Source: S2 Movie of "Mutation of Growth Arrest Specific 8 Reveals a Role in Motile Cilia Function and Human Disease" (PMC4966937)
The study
Gas8 is the mouse counterpart of DRC4, a protein of the nexin-dynein regulatory complex that links neighbouring microtubule doublets in Chlamydomonas flagella. The authors made mice with a genetrap (β-geo) cassette in intron 7 of Gas8 (Gas8 GT) and examined both motile and primary cilia.

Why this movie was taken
It is the mutant half of a pair; S1 Movie shows wild-type trachea. Trachea was dissected, cut lengthwise into strips, kept in warm medium at 37°C and filmed live with high-speed differential interference contrast (DIC), 60x water objective. There is no fluorescent marker; grey levels are DIC contrast only. Single panel, showing cilia on the tracheal epithelium of a Gas8 GT mouse. Captured at 240 frames per second and played back at 30 (8 times slower than real). The file has 250 frames, about 1 s of real time if every captured frame was kept. No clock or scale bar is printed; mouse age is not stated for this movie.

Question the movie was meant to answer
Do the tracheal cilia of Gas8 GT mice move, and if so, how fast and with what form of beat?

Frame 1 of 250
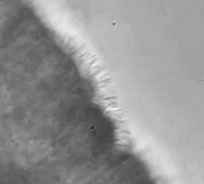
The airway lining is seen edge-on: multiciliated cells at the cut margin of the trachea carry a dense fringe of motile cilia that reaches into the medium. Each cilium is built on an axoneme, normally nine microtubule doublets around a central pair. Dynein arms make neighbouring doublets slide, and the nexin-dynein regulatory complex, which links the doublets, helps turn sliding into bending and controls which dyneins pull when. In healthy mouse trachea this gives a fast effective stroke and a curved recovery stroke, coordinated between neighbours to move mucus. Wild-type mouse trachea usually beats at about 20 Hz (PMC12566158), and the companion wild-type movie beats at roughly 20-28 Hz, or one beat every 9-12 captured frames. The genetrap disrupts Gas8, a component of that complex, so the movie tests whether dyneins can still drive a beat without normal Gas8, and of what form.

The mutant cells have evidently built cilia: many separate shafts project from the apical surface in the focused stretch, so any defect is not a wholesale failure of ciliogenesis. Most shafts look fairly straight and lie roughly parallel to their neighbours, with no obvious bent recovery postures. That could mean stillness, stiffness or one phase of a beat. A single short exposure cannot separate these, and DIC at this resolution does not show the axoneme's internal structure.

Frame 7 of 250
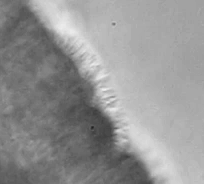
The mutant cilia are moving, so complete stillness, left open at frame 1, no longer fits this stretch of epithelium. Within about 25 ms the shafts on the bulging cell shift and change tilt, blurring around frame 4 and then resolving in a new arrangement, and neighbouring shafts fan slightly differently by frame 7. The cell margin beneath them holds its place, so the tissue is not simply drifting. Dynein-driven sliding is probably still being converted into some bending despite the Gas8 disruption, although a passive push from neighbouring cilia or fluid could contribute.

The excursions look small: the shafts stay fairly upright and straight, and none clearly sweeps down toward the surface or curls into a recovery stroke. In the companion wild-type trachea, at roughly 20-28 Hz, cilia cover about half to two-thirds of a cycle in this time and the fringe visibly flattens against the surface. A restricted beat is therefore possible, but a slow phase or motion toward the viewer could look similar, and no full cycle has yet been seen to give a frequency.

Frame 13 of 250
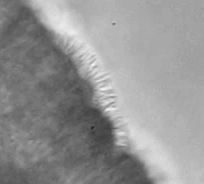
The mutant cilia keep moving over these 25 ms, but through a narrow range. On the bulging cell the shafts shift and change tilt almost every captured frame and look crowded and blurred around frames 8-10; those on its upper outer face are still indistinct at frames 12-13. The clear, straight, evenly fanned row at frames 12-13 belongs to the neighbouring cell above and its junction with the bulge. Many of those cilia are probably near a slow point or a turn in their excursion, or have moved into focus, while the bulge's cilia are out of step with them.

About 50 ms have now passed since frame 1. Cilia in the companion wild-type movie, at roughly 20-28 Hz, complete a full beat or a little more in that time, yet no shaft here has clearly swept toward the cell surface or curled back. That strengthens the case for a restricted, stiff beat, probably because bending is poorly controlled without normal Gas8, though movement toward the viewer could hide some amplitude. Individual shafts cannot be followed through the crowding, so no frequency can be given yet.

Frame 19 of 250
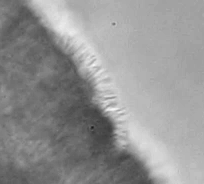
The mutant cilia are moving at different speeds in different places: those on the outer face of the bulging cell rearrange almost every frame, while shafts at the junction with the cell above change step by step at about half that pace. After one clear shift around frames 13-14, a prominent junction shaft keeps nearly the same position and tilt for most of these 25 ms. On the bulge, separate shafts stand out around frame 15, blur around frames 16-17, then reappear by frame 19 in a changed arrangement, with some near the lower edge tilted differently. The junction cilia are therefore either beating more slowly or resting between movements; this interval is too short to tell which.

About 75 ms have passed since frame 1, time for roughly 1.5-2 wild-type beats at 20-28 Hz, and still no broad sweep or curled recovery is evident. Dyneins are probably active, but without normal Gas8 their sliding may be turned into bending weakly or unequally among cilia. Motion toward the viewer could still mimic stillness, and no repeat is clear enough to give a frequency.

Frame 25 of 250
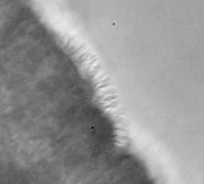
The cilia at the junction above the bulging cell move slowly and in steps. Their shafts keep much the same place and tilt through frame 23, then make one of their larger shifts between frames 24 and 25, when they stand in a different arrangement, some with tips leaning toward the cell above. A hold followed by a quick shift fits intermittent dynein-driven bending, or the turn of a slow beat, although a push from neighbours or movement through focus could contribute.

On the outer face of the bulge, shafts continue to blur and reappear within one or two frames, too irregularly to count as beats. About 100 ms have passed since frame 1, time for two to nearly three wild-type beats at 20-28 Hz, and there is still no obvious full sweep or curled recovery in the focused stretch. Probably the altered regulatory complex leaves sliding active but limits or mistimes the bend; motion toward the viewer remains an alternative.

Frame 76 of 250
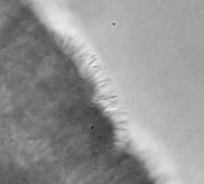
The mutant cilia sustain their motion about 310 ms after frame 1, and it is now long enough to show rhythm. Shafts at the junction above the bulging cell tilt to and fro around much the same outward posture and return about every 20 frames, close to 12 Hz. The out-of-focus fringe of the cell below the bulge pulses about every 10 frames, near 23 Hz, and the blurred fringe farther up near 20 Hz. On the bulge's outer face shafts separate and fade repeatedly, standing out around frames 64-67 and smearing again by frames 73-76, without a firm period. Ciliary length and the cell margin look unchanged.

The companion wild-type cilia, at roughly 20-28 Hz, would make about six to nine beats in this time. Some mutant cilia therefore beat near the normal rate and others at about half of it, so dyneins are cycling. In the focused stretch I still see no broad sweep or curled recovery, nor an obvious wave passing between neighbours. Altered doublet linkage probably limits how far bends develop; motion along the viewing axis could still hide amplitude. Effects on fluid flow cannot be judged, because the fixed specks are probably on the optics.

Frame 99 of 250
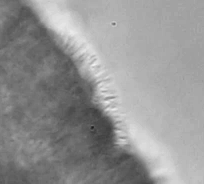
The mutant cilia remain in the same state about 410 ms after frame 1: active, but moving only slightly around an outward posture. At the junction above the bulging cell, a prominent shaft, or successive shafts in the same place, keeps nearly the same tilt at most moments and is less distinct around frame 91. At the bulge's lower edge, shafts are readable around frame 91, smear by frame 95 and stand out again at frame 99. Neighbours only a few micrometres apart therefore change at different speeds, with no clear wave linking them in the focused stretch. These 96 ms allow only about one cycle of the junction's 12 Hz rhythm but two of the faster pulsing in the blurred fringe below the bulge.

This persistence argues against the limited motion being one slow phase of a normal beat, since the companion wild-type cilia, at roughly 20-28 Hz, would have completed about 8-11. Dyneins are probably still driving sliding, while altered doublet linkage limits or poorly times the bends. The repeated smearing on the bulge could still include strokes toward the viewer, and the bulge itself yields no reliable frequency.

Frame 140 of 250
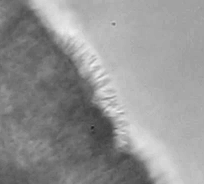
The mutant cilia keep the same restricted motion about 580 ms after frame 1, when the companion wild-type cilia, at roughly 20-28 Hz, would have completed about 12-16 beats. At the junction above the bulging cell, the prominent shaft, or others taking its place, shows only modest changes in tilt, but these still recur about every 20 frames, near 12 Hz. Nothing suggests that the cilia are tiring or recovering a full sweep.

The clearest rhythm is on the cell below the bulge, whose out-of-focus fringe returns to nearly the same pattern at frames 103, 113 and 123, about 24 Hz. Its dyneins are therefore cycling at a near-normal rate. The lower bulge is less regular: its shafts are distinct around frames 116 and 128 and blurred around 122 and 134, but the arrangements at these paired frames are not alike, so this is no firm beat. Neighbouring patches thus differ about twofold in rate, which argues against the slow cilia being simply pushed by the fast ones and suggests that coordination is local at best. Altered doublet linkage probably limits bend size and mistimes the beat. In other work, airway cilia lacking the related subunit DRC1 also beat stiffly, with reduced amplitude and at about half the control rate (PMC13177200).

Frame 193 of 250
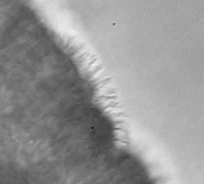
The mutant cilia keep their restricted motion about 800 ms after frame 1, when the companion wild-type cilia, at roughly 20-28 Hz, would have completed about 16-22 beats. At the junction above the bulging cell, shafts lean slightly toward the cell above around frame 184, then lie closer to straight outward by frames 187 and 193. This rocking still recurs about every 20 frames, near 12 Hz, and includes no sweep toward the surface or curled recovery. The dyneins evidently have not run down, so a lasting limit on bending, probably from altered doublet linkage, fits better than fading energy supply.

The fringe of the cell below the bulge also holds its faster pulsing, about every 10 frames. On the lower bulge, shafts are distinct at frames 172, 181 and 193 but indistinct at 175 and 184, so no single period fits there: the beat may be irregular, or overlapping cilia out of step may hide a regular one.

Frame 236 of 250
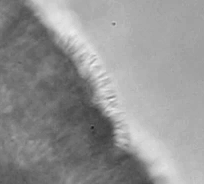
The mutant cilia still make the same restricted movements about 980 ms after frame 1, when the companion wild-type cilia, at roughly 20-28 Hz, would have completed about 20-27 beats. Shafts at the junction above the bulging cell keep returning to nearly the same outward tilt, about every 20 frames, and this 12 Hz rocking is now at its clearest; none sweeps down or curls into a recovery stroke. The fringe of the cell below still pulses about every 10 frames, near 24 Hz. Dyneins therefore stay active at two quite different rates in adjacent patches, while altered doublet linkage probably keeps the bends small; strokes toward the viewer could still hide some amplitude.

On the lowest part of the bulge, frames 212, 224 and 236 look alike and the cilia smear at 215 and 227, but the frames between do not repeat in order: 221 and 233 show different arrangements. Such resemblances are expected now and then among crowded cilia, so they do not set a rate for this patch, whose motion is at most weakly periodic near 20 Hz.

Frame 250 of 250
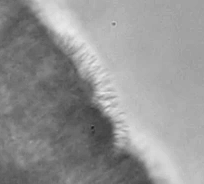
The mutant cilia end the film, about 1.04 s after frame 1, as they began: motile, but rocking around an upright posture. Shafts at the junction above the bulging cell hold a similar arrangement from frames 241 to 243, shift between frames 243 and 244, and keep the new arrangement with smaller changes to frame 250. A hold, a quick shift and a second hold fit half a cycle of their slow, roughly 12 Hz beat. The lowest cilia on the bulge change faster, smearing at frame 245, leaning toward the cell below at 248 and looking more evenly spaced at 250, with no clear period.

The companion wild-type cilia, at roughly 20-28 Hz, would have made some 21-29 beats, each sweeping the fringe down and up, yet no full sweep or curled recovery has been evident in the focused stretch here. Dyneins probably still generate sliding that altered doublet linkage turns into limited, poorly coordinated bends. Motion toward the viewer remains possible, because the two movies may not cut the beat plane at the same angle.

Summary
Tracheal multiciliated cells clear mucus when axonemal dyneins slide neighbouring doublets and the nexin-dynein regulatory complex helps shape that sliding into a large, coordinated bend. The Gas8 GT cells here built a dense fringe of cilia that stays motile for the whole 1.04 s. In the focused stretch the shafts rock around an upright posture, with no full sweep or curled recovery. In the companion wild-type movie the cilia beat at roughly 20-28 Hz, and every stroke visibly flattens and raises the fringe.

The mutant cilia have local rhythms that last throughout. Those on the cell above the bulge and at the junction return about every 20 frames (12 Hz). The out-of-focus fringe of the cell below pulses about every 10 frames (23-24 Hz), and that farther up near 20 Hz. The bulge's own cilia change fastest but less regularly. The still cell margin and quiet tissue show that this is not drift, noise or compression.

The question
Yes, the cilia move, and they beat. Their rate ranges from about half the wild-type value at the junction to near normal in the blurred fringes; the bulge gives only a weak tendency near 20-25 Hz. The form is a stiff rocking of limited amplitude: local tilt varies with a standard deviation of about 4-12 degrees along most of the focused fringe and up to 19 at the lowest bulge, against 15-50 degrees in wild type. Neighbouring patches run at different rates, so no wave spans the focused stretch. Strokes toward the viewer could hide amplitude, and the form of beat in the blurred fringes cannot be judged. A reduced stroke fits other work on this complex: airway cilia lacking CCDC65 were stiff but faster than controls, 14.5 against 10.9 Hz (PMC3753302), and those lacking DRC1 stiff and slower, 4.2 against 8.6 Hz (PMC13177200). Attributing the defect to Gas8 needs more fields and animals than one of each genotype.

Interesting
First, cilia a few micrometres apart differ in speed rather than in whether they move: the bulge changes about twice as much from frame to frame as the junction, while their total fluctuation is similar. The slow 12 Hz rocking beside 20-24 Hz neighbours is unlikely to be passive pushing, so it is probably dynein-driven. I am fairly sure of the difference but not its cause, which could be variable residual regulatory-complex function, dynein activity or viewing angle. Tracking cilia on isolated cells, then staining them for GAS8 and dyneins, would test it.

Second, shafts keep returning to one outward posture (frames 1-250). Elastic doublets may dominate over weak or balanced dynein forces. The posture is fairly certain, the mechanism a guess. Inhibiting dynein or depleting ATP would show whether posture and movement persist; demembranated cilia given ATP could test residual bending.

Third, the blurred fringe farther up shows bands that drift along it in one direction, mainly in the first half of the film, which may be a short-range wave. If so, some local coordination survives; overlap of defocused cilia could mimic it, and my confidence is low. Top-view imaging with tracer beads would show whether any such wave drives flow.

